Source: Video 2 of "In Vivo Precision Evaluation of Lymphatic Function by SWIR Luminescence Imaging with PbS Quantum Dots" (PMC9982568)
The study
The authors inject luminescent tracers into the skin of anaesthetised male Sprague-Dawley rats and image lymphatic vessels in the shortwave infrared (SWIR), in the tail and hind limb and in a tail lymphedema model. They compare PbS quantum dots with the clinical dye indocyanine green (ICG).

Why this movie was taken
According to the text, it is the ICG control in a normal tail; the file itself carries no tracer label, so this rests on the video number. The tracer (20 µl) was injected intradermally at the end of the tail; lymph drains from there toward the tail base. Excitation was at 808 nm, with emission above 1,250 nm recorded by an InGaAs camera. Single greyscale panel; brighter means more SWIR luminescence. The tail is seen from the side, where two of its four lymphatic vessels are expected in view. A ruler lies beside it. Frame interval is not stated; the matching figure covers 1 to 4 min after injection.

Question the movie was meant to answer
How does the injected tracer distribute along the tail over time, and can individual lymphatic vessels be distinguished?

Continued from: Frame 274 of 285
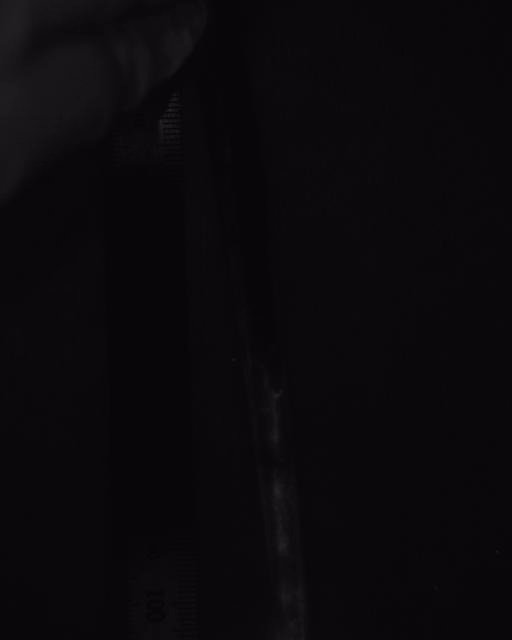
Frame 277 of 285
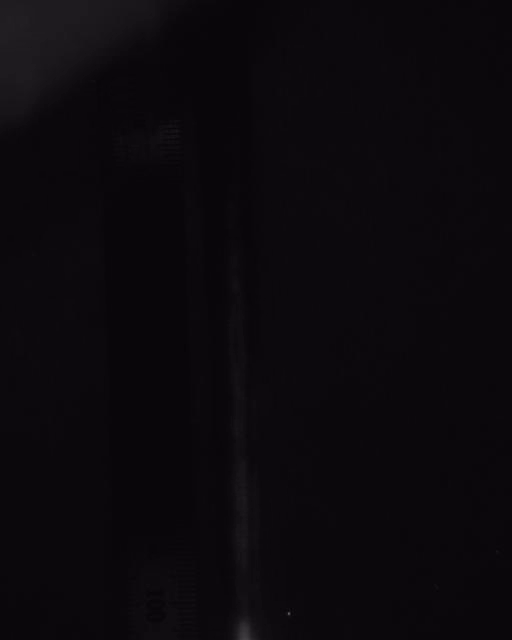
The collectors have not changed their filling; the tail has been turned back, and a long strand again replaces the beaded vessel. While the hand is still at the tail base and the tail still slants, the hook and dark gaps have already gone, a more continuous strand reaches into the proximal half, and the bright depot end is back. Only then does the tail swing toward the ruler as the hand withdraws. Lymph could hardly refill such a length and erase the beading that fast, so this reversal strongly supports rotation, and the depot had only been out of view.

The beaded vessel ended in mid-tail, whereas this strand reaches further, so collectors on different faces may be unequally filled, though depth and angle also affect detection. The beaded one need not be the second distal strand suspected earlier; it could be another of the tail's four collectors. From this side, a faint line beside the distal band again only hints at a neighbour. No surge or contraction is shown.

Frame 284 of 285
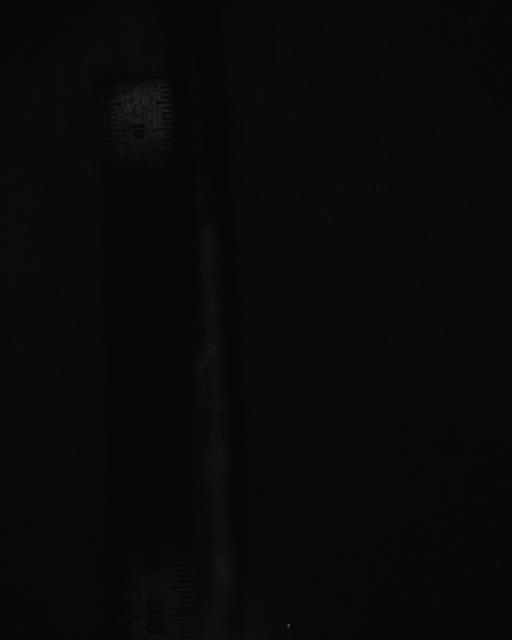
Separately filled vessels come into view again as the tail turns, and they now look connected. The tail first lies straight with a single long strand. Then its distal end swings away from the ruler, and a shorter vessel appears on the ruler-facing side, beside a thinner strand that continues further toward the base. The shorter vessel ends in a mid-tail fork with the same spacing of bright stretches and gaps as the beaded vessel before, so it is probably the same one. As the tail swings back, one arm of the fork persists as a short oblique spur meeting the long strand.

Before, however, the forked vessel lay on the other side of its longer neighbour. Rolling a tail cannot swap two vessels on its visible face, so the neighbour now is probably a different collector, perhaps the faint line seen earlier along the opposite edge. At least three tracer-filled vessels would then be present, with the fork reaching toward the one on each side.

A link of this kind could pass lymph to a neighbour and explain why the forked vessel ends there. Vessels crossing at different depths could look similar. The final broadening and dimming fit motion blur, and the depot has again left view. No surge or contraction is shown. The tracer distinguishes vessels only at favourable angles.

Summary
Dermal lymphatic capillaries take up tracer at the injected tail tip and pass it to collecting vessels, which carry lymph toward the tail base. Depot pressure, collector contraction and external squeezing can all drive this flow, and valves oppose its return.

Times are frame numbers because the interval is unknown; about three frames in ten repeat the one before. Tracer already filled the distal collectors at frame 1. Its visible limit moved about 1 cm by frame 39, roughly 6 mm more as a dilute thread by 56, little to 86, then further by 123 and 166, about 3 cm in all by the ruler. Some of this may be improving detection rather than movement of the true front.

Fingers touched or pinched the tip at 9–10, 26–29, 83–85, 100–102, 113, 130–132, 140–143 and 196–203. Gains in the proximal half clustered around and soon after these touches, though not every touch gave one. They levelled off in undisturbed stretches (late 30–56, 61–82, late 144–195, 227–269). Squeezing therefore probably helped drive transport. After 196–203 the proximal thread was brighter, but the pose had also changed. From 271 the tail was turned and other vessels appeared. No contraction or travelling bolus was identifiable, so pumping was neither shown nor excluded.

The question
The movie answers partly. Tracer distributes as a column from the distal depot toward the base, brightest distally and fading proximally. Frames 1, 39, 56, 123 and 166 show its stepwise advance; later changes of pose make small gains unreliable.

Individual vessels are distinguished poorly from the original side. Paired distal strands recur at 1, 166 and 224, little more than 1 mm apart, but merge at their edges, and only one can be followed proximally. During rotation (273–274, 281) vessels about 3 mm apart separate much better, so viewing angle matters as well as scattering and weak signal. In the companion Supplemental Video 1, presumably quantum dots, similarly spaced strands are visible along almost the whole distal band and end several times brighter. Their edges overlap about as much, so the advantage there looks mainly one of signal; tracer identity and exposure are not stated in the files.

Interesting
1. Tracer advanced around handling and stalled at rest, while the depot stayed bright whenever exposed. The clearest case is 144–150: the proximal thread brightens within a few frames of release, with the tail still, then stays level. Depot pressure may fade, or anaesthesia may weaken pumping. In other rat-tail work, packet rates peaked around dye arrival and then settled lower [PMC3744037]. Confidence is moderate for the association, low for the cause, because pose, compression and detection limits interfere. Timed pressure on a fixed tail would test it.

2. A mid-tail fork ends the shorter vessel (274, 283) on opposite sides of a longer neighbour in two poses. That suggests at least three filled collectors and perhaps links to both sides, which could let lymph bypass a blockage. I am moderately confident the fork is anatomy, less so that it is a connection; crossing vessels could look alike. Three-dimensional imaging, or injecting each collector separately, would test this.

3. Bright stretches alternate with gaps. The proximal gaps kept their place along the tail through several poses (about 144–270), so they are probably fixed features, perhaps valve-bounded segments or deeper vessel. Matching them to valves stained for PROX1 or integrin α9 in the same tail would test this.

